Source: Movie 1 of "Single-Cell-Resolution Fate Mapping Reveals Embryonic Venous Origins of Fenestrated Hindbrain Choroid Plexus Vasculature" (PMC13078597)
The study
The authors follow endothelial cells, the cells that line blood vessels, in the heads of living zebrafish embryos to learn where the vessels of the hindbrain choroid plexus come from.

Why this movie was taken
It follows individual endothelial cells of the middle cerebral vein (MCeV), a vessel at the midbrain-hindbrain boundary. It lies just caudal to the mesencephalic artery (MtA), whose cells are tracked in a companion movie of the same embryo. The embryo carries Tg(kdrl:EGFP), which labels endothelial cells (shown in white/grey); no mutation or drug treatment is mentioned. This is a dorsal view by confocal microscopy at 28.5°C. Ten MCeV cells were tracked with software, and each is marked by a circle of its own colour; the circles are overlays, not fluorescence. Single panel, 8 min between frames, from 34 to 48 hours post fertilization (hpf). No clock or scale bar is visible in the frames supplied.

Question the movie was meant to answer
How do individual endothelial cells of the MCeV behave over this period, and where is each one at the end?

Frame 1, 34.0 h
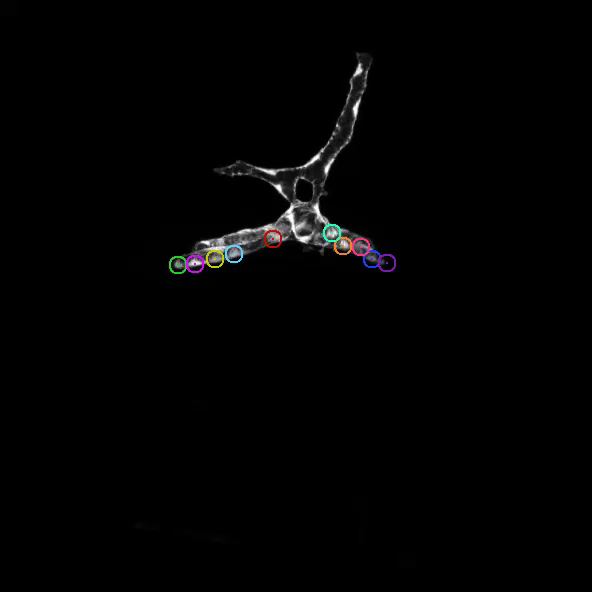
The middle cerebral vein (MCeV) is a paired vessel whose two sides meet near the dorsal midline at the midbrain-hindbrain boundary. Its wall is built of endothelial cells, which in other zebrafish vessels stay joined by junctions while they crawl, exchange neighbours, divide or sprout. Veins normally carry blood away from the brain, yet in other zebrafish vessels venous endothelium is also a major source of cells for new vessels. The tracking therefore asks whether MCeV cells stay in the vein or leave it, perhaps to supply the vessels of the hindbrain choroid plexus.

At 34 h, kdrl:EGFP shows an already connected network. Rostral to the midline junction, bright walls flank a dark interior, so those vessels probably have lumens, and endothelium encircles an avascular gap between them. On one side two closely apposed vessels run laterally; the more rostral is probably the MtA, with the tracked MCeV cells behind it. Five tracked cells lie on each side, from beside the junction out to the lateral ends. Short protrusions at the junction's caudal edge may be exploratory filopodia, but one frame cannot show whether they advance. No labelled vessel is evident over the hindbrain caudal to the MCeV, so any vessel appearing there later would have to be newly built or enter from elsewhere.

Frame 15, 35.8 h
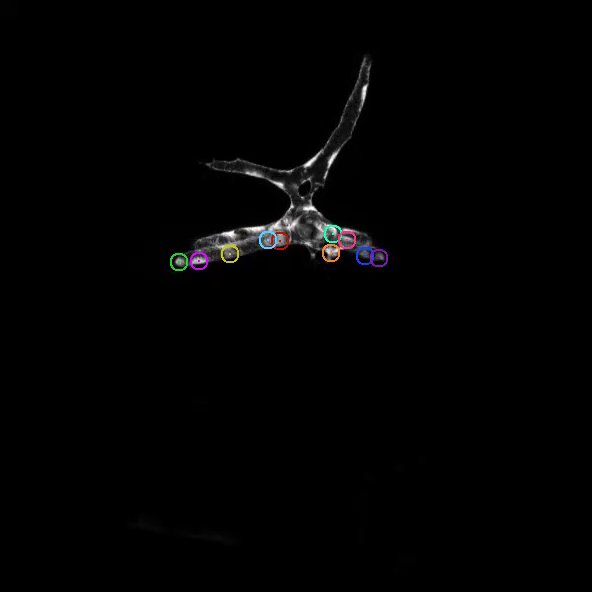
The MCeV's endothelial cells are moving along the vein toward the midline, at speeds that differ from cell to cell. Cells on opposite sides converge, which drift of the embryo would not produce. On one side, the second-most-medial cell closes almost the whole gap to the slower cell ahead, while the two most lateral cells barely move. On the other, one cell passes its nearly stationary medial neighbour and by 35.2 h reaches the junction's caudal edge, so the cells are changing neighbours within a wall that stays continuous. In other zebrafish vessels endothelial cells often migrate against flow; if blood drains laterally here, that could guide them, but flow is not visible.

Protrusions at the caudal edge come and go, and one now projects close to the overtaking cell. They look exploratory, as no labelled sprout has entered the hindbrain. Rostrally, the avascular gap steadily shrinks as the surrounding endothelium closes in, probably through vessel remodelling.

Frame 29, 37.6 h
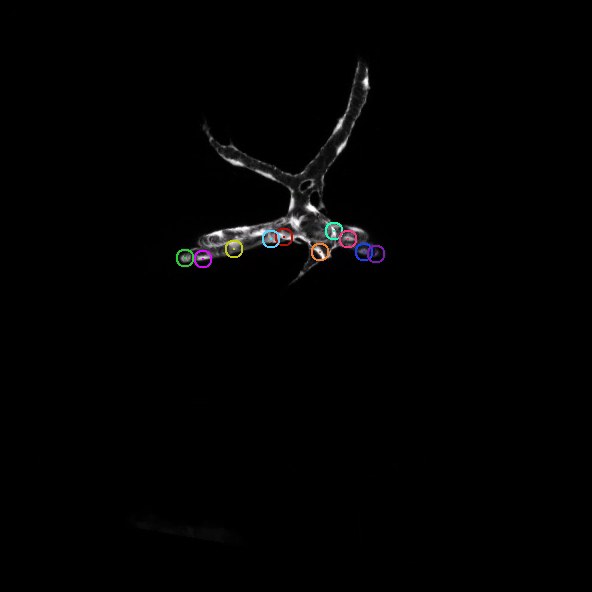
The MCeV has started to sprout. One of the short caudal protrusions, until now exploratory, persists and becomes a pointed process several times longer, reaching into avascular hindbrain and angling toward the midline. It lengthens mainly after 36.7 h. The cell that overtook its neighbour shifts medially during this extension and now lies at the sprout's base, so it is the likely tip cell, although shared kdrl:EGFP cannot prove the process is its own. The site fits the dorsal longitudinal vein (DLV), which in other embryos sprouts caudally from this midline junction (PMC12365138) and supplies the hindbrain choroid plexus. There its formation depends on Vegfab together with Vegfc or Vegfd (PMC7840183), so a local VEGF source could be acting here.

The other nine cells stay in the vein wall and keep their order, with only slight medial movement, so departure is selective so far.

Rostrally, a spur beside the older gap extends caudally and appears to rejoin the vessel, enclosing a second gap. The first gap narrows but persists, so the network is adding connections as well as closing spaces.

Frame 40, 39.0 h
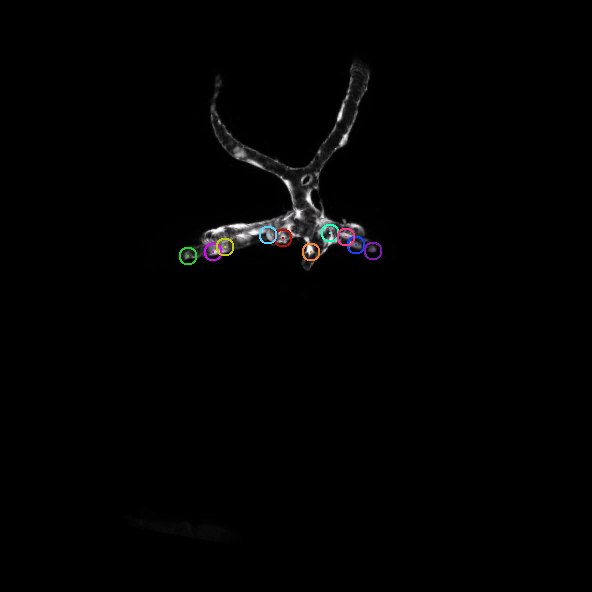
The leading cell stays at the base of the sprout while the process ahead of it is reshaped rather than lengthened. The slender process shortens and turns from obliquely medial to more directly caudal, becoming a blunt stub by 39.0 h, while the tracked cell body shifts only a little medially, without moving farther from the vein. Probably the tip cell is withdrawing its long exploratory extension while re-sensing direction; a tilt out of the imaged depth could add to the apparent shortening. A lateral spike seen at 38.1 h does not persist, consistent with probing.

Migration within the vein is not uniformly medial. On the opposite side, one mid-vein cell reverses laterally after about 38.1 h as its lateral neighbour advances, leaving them nearly touching; the two medial cells hardly move. On the sprouting side, the second-most-lateral cell closes on the cell ahead. All nine remain in the wall.

Rostrally, the first gap shrinks to less than half its 37.6 h area, while the second stays open. The walls around the older space are still closing in. One rostral vessel now reaches farther forward, either growing or entering the imaged depth.

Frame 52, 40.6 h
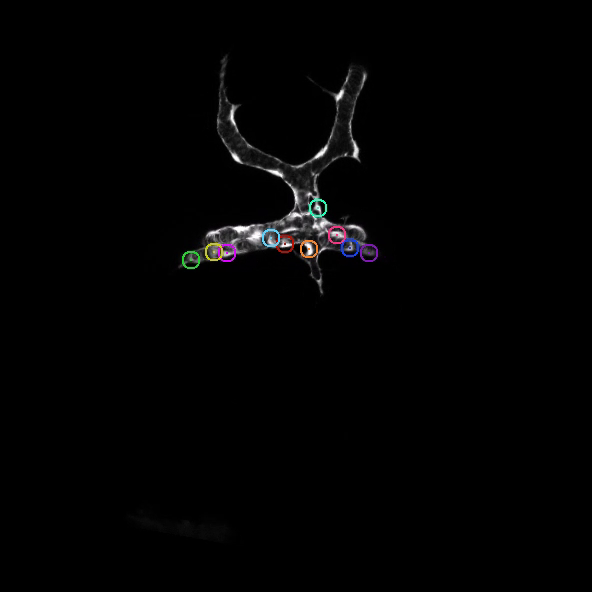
A second tracked cell is now leaving the MCeV, in the opposite direction. The nearly stationary medial cell, once overtaken by the sprout's leader, moves rostrally from about 39.5 h into the slender endothelial strand beside the midline vessel, so the vein probably feeds existing rostral vessels as well as the new sprout. Its lateral neighbours edge medially behind it, which would help keep the wall covered.

The caudal sprout regrows, thin by 39.5–39.8 h and both longer and thicker by 40.6 h, so its shortening was a pause. Its tracked cell stays at the base, so either its extension leads or another cell does.

On the opposite side, the advancing cell is tracked medial to the one moving laterally from 39.5 h, probably a neighbour exchange within the vein. The laterally moving cell's marker changes place in a single frame where the two cells' fluorescence overlaps, so the timing is uncertain.

Rostrally, the first gap collapses by 39.4 h, probably as adjoining walls fuse, and the second shrinks. New spurs, one with a long filopodium, suggest the rostral vessels are also becoming angiogenic.

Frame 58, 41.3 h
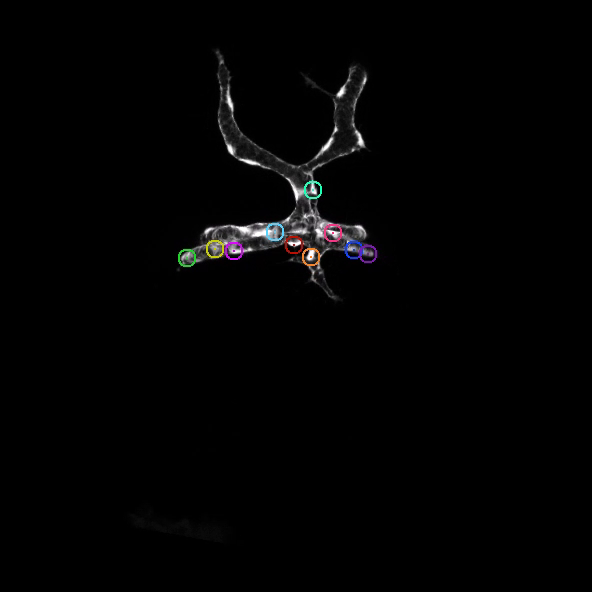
The sprout's leading cell takes its first short step away from the vein. After staying at the base, its tracked body shifts slightly caudally, mostly after 40.8 h, while its neighbours in the wall do not shift the same way. This supports extension first and cell-body translocation second, although the body has moved far less than the tip. The sprout meanwhile swings from nearly straight caudal to obliquely lateral, toward the side its leader came from, and ends in a fine, spiky tip. The tip is probably still sampling direction. A second small process stands beside the base, tethered to the vein by a fine strand around a small opening, near the next cell on the opposite side. That cell advances medially toward the leader, so it could be a follower, though it has not left the vein.

The other departing cell climbs along the midline vessel until about 41.2 h, then pauses, trailing thin strands. The second gap has narrowed to slits beside these strands, so the strand carrying this cell is merging with the vessel. Whether the cell will settle in this wall is not yet clear.

Rostrally, one short spur shortens by 40.8 h, while the opposite filopodium persists, so those sprouting attempts are also selective.

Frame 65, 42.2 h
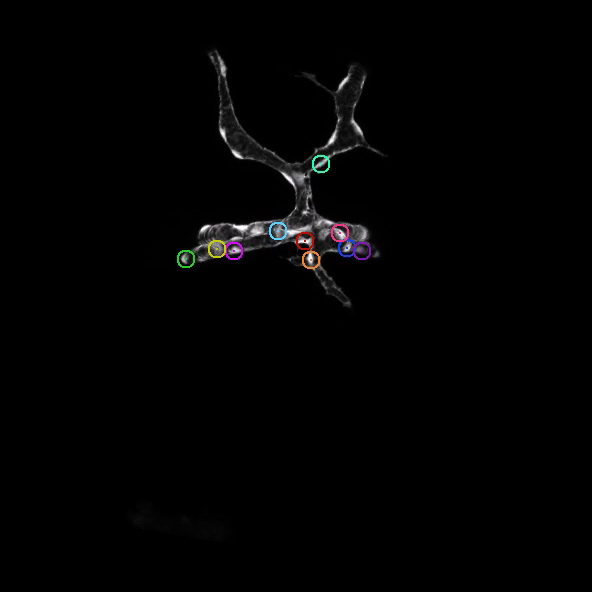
The rostral-migrating cell leaves the midline vessel and enters one of its two branches, which by position are probably the mesencephalic veins (MsV) of the midbrain. It climbs to the fork by 41.7 h, lingers until about 42.0 h, then turns into the branch on its own side and covers most of that new ground by 42.2 h, lying stretched along the slender wall. The midline vessel was therefore a route, and MCeV cells can supply more distant rostral vessels. What selects the branch, perhaps flow or neighbour contacts, is not visible. Behind the cell, the midline vessel narrows by about a third from 41.3 h, so its lumen is probably shrinking.

The caudal sprout lengthens modestly and thickens, with brighter edges flanking a dimmer core. It may be starting to form a lumen or gaining a second cell. Its leader's body hardly advances, so it has not yet clearly left the base. Behind it, the likely follower moves medially, mainly after 41.7 h, but remains in the vein. The small second process beside the base persists, still joined to the vein by its strand.

On the sprouting side, two mid-vein cells approach each other from opposite directions, so rearrangement continues. Rostrally, the spur at the branch's bend extends laterally again.

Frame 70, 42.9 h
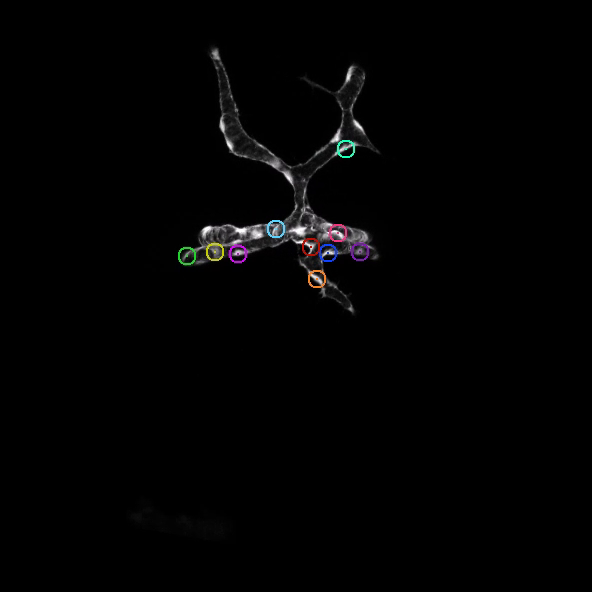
The sprout's leading cell has now clearly left the MCeV. Its body stays at the base until about 42.5 h, then moves caudally in one burst and lies stretched along the sprout by 42.9 h. The tip advances only a little meanwhile, which fits extension first and body translocation second.

The leader leaves behind a broader base, where two walls flank a dim interior and the small neighbouring process has largely merged into it, though a fine strand still bridges to the vein. The vein wall is probably being drawn out into a tube, although a lumen is not proven. Two cells now flank this base: the likely follower from the opposite side, and a same-side cell that advances medially after 42.5 h, passing a neighbour in the more rostral wall. Both could follow, so recruitment may come from both sides of the vein.

The rostral migrant continues along its branch to the bend, slowing after 42.6 h near the lateral spur. Behind it, the midline vessel keeps narrowing, to about half its 41.3 h width, while the branch keeps its calibre. The narrowing is therefore local, perhaps because endothelium has moved on or flow has fallen; neither is measured here.

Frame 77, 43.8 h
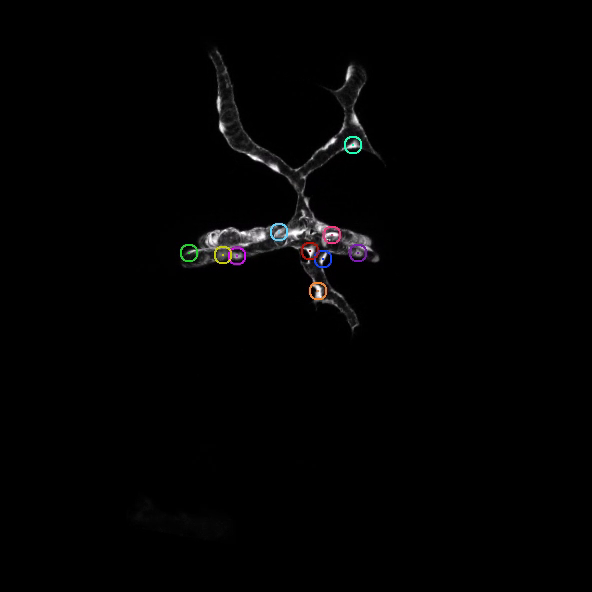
The caudal sprout is becoming a multicellular, probably tubular branch. Its leader advances again, mostly between 43.1 and 43.2 h, and the tip extends from then until about 43.5 h, bending from oblique lateral toward caudal, so this time body and tip move almost together. A fine filopodium persists at the tip, and small spikes appear beside the leader, so the branch is still exploring. Two walls flank a dim interior along most of its length, which strengthens the case for a lumen, though kdrl:EGFP cannot show flow or an open connection. In other embryos the DLV has a lumen while it sprouts (PMC12365138).

Recruitment from both sides of the vein gains support. The same-side follower moves medially until 43.1 h, then creeps caudally into the sprout's root, while the opposite-side follower shifts slightly caudally after 43.5 h. Neither has travelled far into the branch.

Rostrally, the midline vessel pinches by 43.4 h to about a third of its 41.3 h width, until its walls nearly touch below the fork. This looks like lumen collapse. Flow changes drive vessel pruning in the zebrafish midbrain (PMC3419171), so pruning is possible, but the link stays unbroken. The first rostral migrant slows at the bend, where the lateral spur lengthens while the long filopodium retracts.

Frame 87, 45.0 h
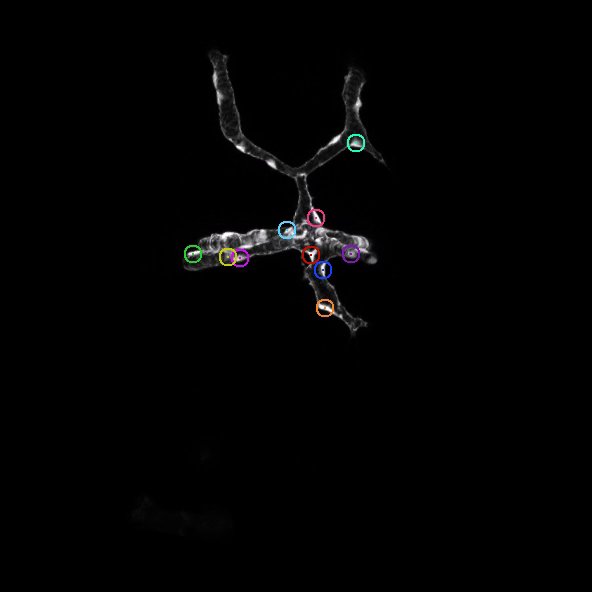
A second MCeV cell now joins the rostral route while the caudal sprout gains its first clear follower. The cell in the more rostral vein wall on the sprouting side creeps medially from about 44.1 h, then moves into the root of the midline vessel by 45.0 h. Beforehand, that vessel's pinched neck below the fork widens into two separated walls, mostly after 44.4 h. A probable lumen is therefore opening as more endothelium arrives, perhaps helped by pressure from blood, which is not visible.

Caudally, the same-side follower slides into the sprout after 44.4 h, while the opposite-side one stays at the base, so commitment is unequal. The leader advances mainly after 44.8 h, but the tip barely extends and instead forks into short filopodia, probably re-sensing direction. The proximal sprout broadens, consistent with tube expansion.

Across the midline, the most medial cell approaches the junction. The first rostral migrant stays at its bend, and a nearby fine filopodium retracts.

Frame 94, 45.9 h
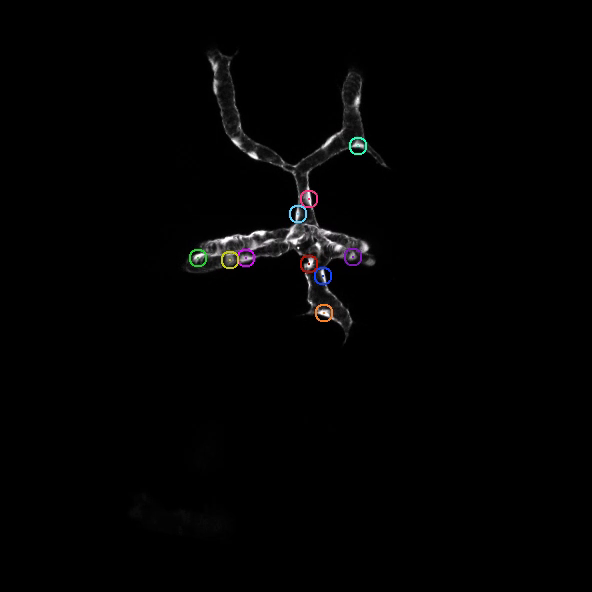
The MCeV now supplies the rostral route from both sides. On the side opposite the sprout's origin, the most medial cell waits at the junction until about 45.3 h, then enters the midline vessel in a quick step by 45.6 h and climbs more slowly. The second rostral migrant climbs ahead of it, so the two lie stretched along opposite walls of the vessel, with a clear dim core between them up to the fork. They are probably enlarging a shared tube, although perfusion is not visible.

The caudal sprout reorganizes with little net lengthening. Its forked tip becomes blunt by 45.7 h, then forms one caudally directed point by 45.8 h, while the distal branch broadens. A fine filopodium beside the leader persists from about 45.6 h, so it may be probing toward the midline. The same-side follower advances mainly before 45.6 h; the opposite-side one moves caudally into the root only near the end, suggesting delayed commitment. The remaining lateral cells stay in the vein.

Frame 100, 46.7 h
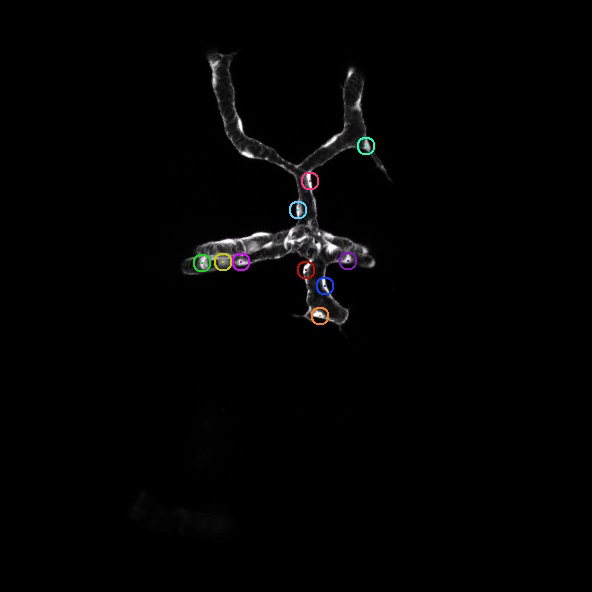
The caudal branch is gaining cells while its front is reorganized. Its caudally directed point steadily withdraws, leaving a blunt, wide end with only a fine trailing filopodium. The leader shifts slightly toward the medial corner, where the sideways filopodium persists. This supports midline probing, and the leader may be about to turn that way. The opposite-side follower, committing late, steps into the branch by 46.1 h and holds along its medial wall, while the same-side follower advances along the other wall, mostly after 46.6 h. Cells from both sides of the MCeV therefore now line a tube-like branch, which can be populated without net lengthening.

Rostrally, the second migrant moves quickly to just below the fork after 46.5 h, pulling ahead of the slower cell opposite. The first migrant leaves its pause after 46.3 h and shifts to the root of the lateral spur, which extends slightly. It may become that spur's stalk or tip, although it has not entered it. The four remaining vein cells make only small shifts.

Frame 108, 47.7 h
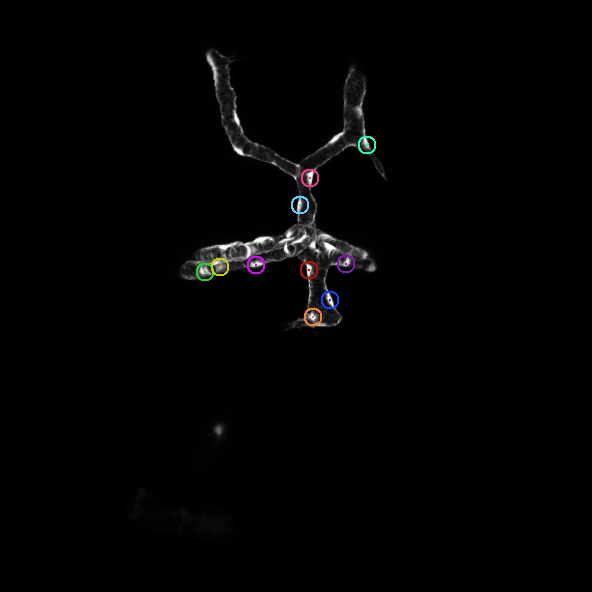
The caudal branch is swinging onto the midline and sending a process sideways instead of growing caudally. Its trunk, about 23° off the caudal direction at 45.0 h, is only about 8° off by 47.7 h as the blunt end's outer corner draws in. The medial process briefly shortens, then regrows after about 47.4 h as a thicker extension with several filopodia, reaching past the line of the midline vessel. The leader's body shifts the same way after 47.2 h while the last caudal filopodium disappears. This supports the earlier reading that it would turn, although no partner or guidance cue is visible. In other embryos the DLV lies on the midline and bifurcates laterally toward the posterior cerebral veins at about 53 h (PMC12365138), so this earlier process may be exploratory. An isolated kdrl:EGFP spot brightens far caudally on that side from about 47.2 h; it may be other endothelium entering the imaged depth, but it remains unconnected.

The same-side follower advances steadily along the lateral wall while the opposite-side follower holds near the root, so the branch's cells are spreading apart.

In the vein, one cell moves medially away from two clustered lateral neighbours. The three rostral migrants nearly stop, though their midline vessel bulges, perhaps by lumen expansion. The MCeV has thus supplied three tracked cells rostrally and three caudally, retaining four.

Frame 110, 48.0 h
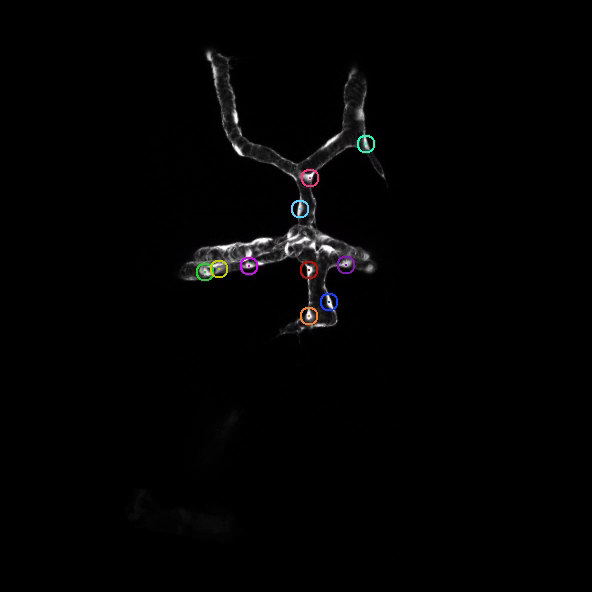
The caudal branch ends this period still redirecting its growth sideways, with no visible connection to another vessel. The medial process lengthens again and sends out fine filopodia, one pointing caudally. The leader's body shifts the same way, mostly after 47.9 h, and aligns with the medial wall, while the opposite corner of the blunt end draws in. The branch is probably shifting its membrane toward the new growth direction. Both followers nearly hold position.

In the vein, the cell that had been moving medially reverses by 47.9 h, so its medial run did not lead to departure. Rostrally, the slower midline-vessel cell slips slightly back toward the vein as the bulge subsides, which weakens sustained lumen expansion as its cause. The isolated caudal spot fades to an elongated, unconnected streak, so its identity stays open.

At 48 h, three of the ten tracked cells lie in or beside rostral vessels (two in the midline vessel, one at the lateral spur), three line the caudal branch, and four remain in the MCeV. The vein therefore supplies cells in both directions.

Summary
The MCeV acts as a reservoir of migratory endothelial cells that supplies vessels rostrally and caudally while its wall stays continuous. At 34 h all ten tracked cells lie in the vein. Over the next hours many move medially, some changing neighbours. Between 36.7 and 37.6 h a caudal sprout extends with one cell at its base; its site and direction fit the dorsal longitudinal vein (DLV). It withdraws by 39.0 h, regrows by 40.6 h, and the leader's body follows in a burst at 42.5–42.9 h, so extension largely precedes body translocation. Followers from both sides then enter (44.4–46.1 h), and the branch becomes multicellular and tube-like. From about 45.5 h it swings toward the midline and then sends a process medially; by 48 h it has made no visible connection.

Rostrally, one cell leaves the vein from 39.5 h and by 42.2 h reaches a branch, probably a mesencephalic vein. Behind it the midline vessel pinches to about a third of its width by 43.4 h, then reopens after 44.4 h as two more MCeV cells approach and enter it (45.0–45.6 h). The rostral network also loses its avascular gaps and makes selective spurs. VEGF, flow or neighbour contacts could guide these choices; none is visible.

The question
Individual MCeV cells take three courses. By 48.0 h three have moved rostrally (one low in the midline vessel, one at its fork, one beside the lateral spur), three line the caudal branch, and four remain in the vein. The 34.0 and 48.0 h frames show start and end; 42.9 h shows the leader outside the vein, and 45.9 h shows both routes occupied. The movie answers the question clearly for these ten cells. In the companion movie of the same embryo, none of five tracked MtA cells leaves its vessel, which favours a venous source. In other embryos the DLV sprouts caudally from this junction (PMC12365138) and joins the posterior cerebral veins at about 54 h to form the choroid plexus vessels (PMC7840183). This movie ends before that, and cannot show what untracked cells contribute. Identities rest on tracking, because kdrl:EGFP is shared.

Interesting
1. Starting position appears to predict departure. The cells that stay are the most lateral at 34 h (three on one side, one on the other), while the medial six leave. Midline cues or simple proximity could explain this. The pattern is clear but comes from one embryo; photoconverting medial or lateral cells in many embryos would test it.

2. Rostral and caudal migrants come from interspersed positions on both sides, so mediolateral position alone does not set direction. Wall position (rostral or caudal) or prior molecular identity might. Confidence is moderate; depth-resolved tracking with arterial, venous and Notch reporters could separate these.

3. The midline vessel nearly closes at 43.4–44.4 h and reopens as two vein cells approach and enter it. The new cells may rescue a vessel close to pruning, or returning flow may reopen it and draw cells in. The sequence is certain, the cause unknown. Imaging with a red-cell reporter and ablating the second migrant would separate these.

4. The caudal branch stops advancing caudally at about 46 h, straightens onto the midline and extends a medial process. A local cue or an approaching partner could be responsible. DLV formation needs Vegfab with Vegfc or Vegfd (PMC7840183), so imaging those mutants and ligand reporters beyond 48 h would test the first; deeper imaging could identify the isolated caudal signal.

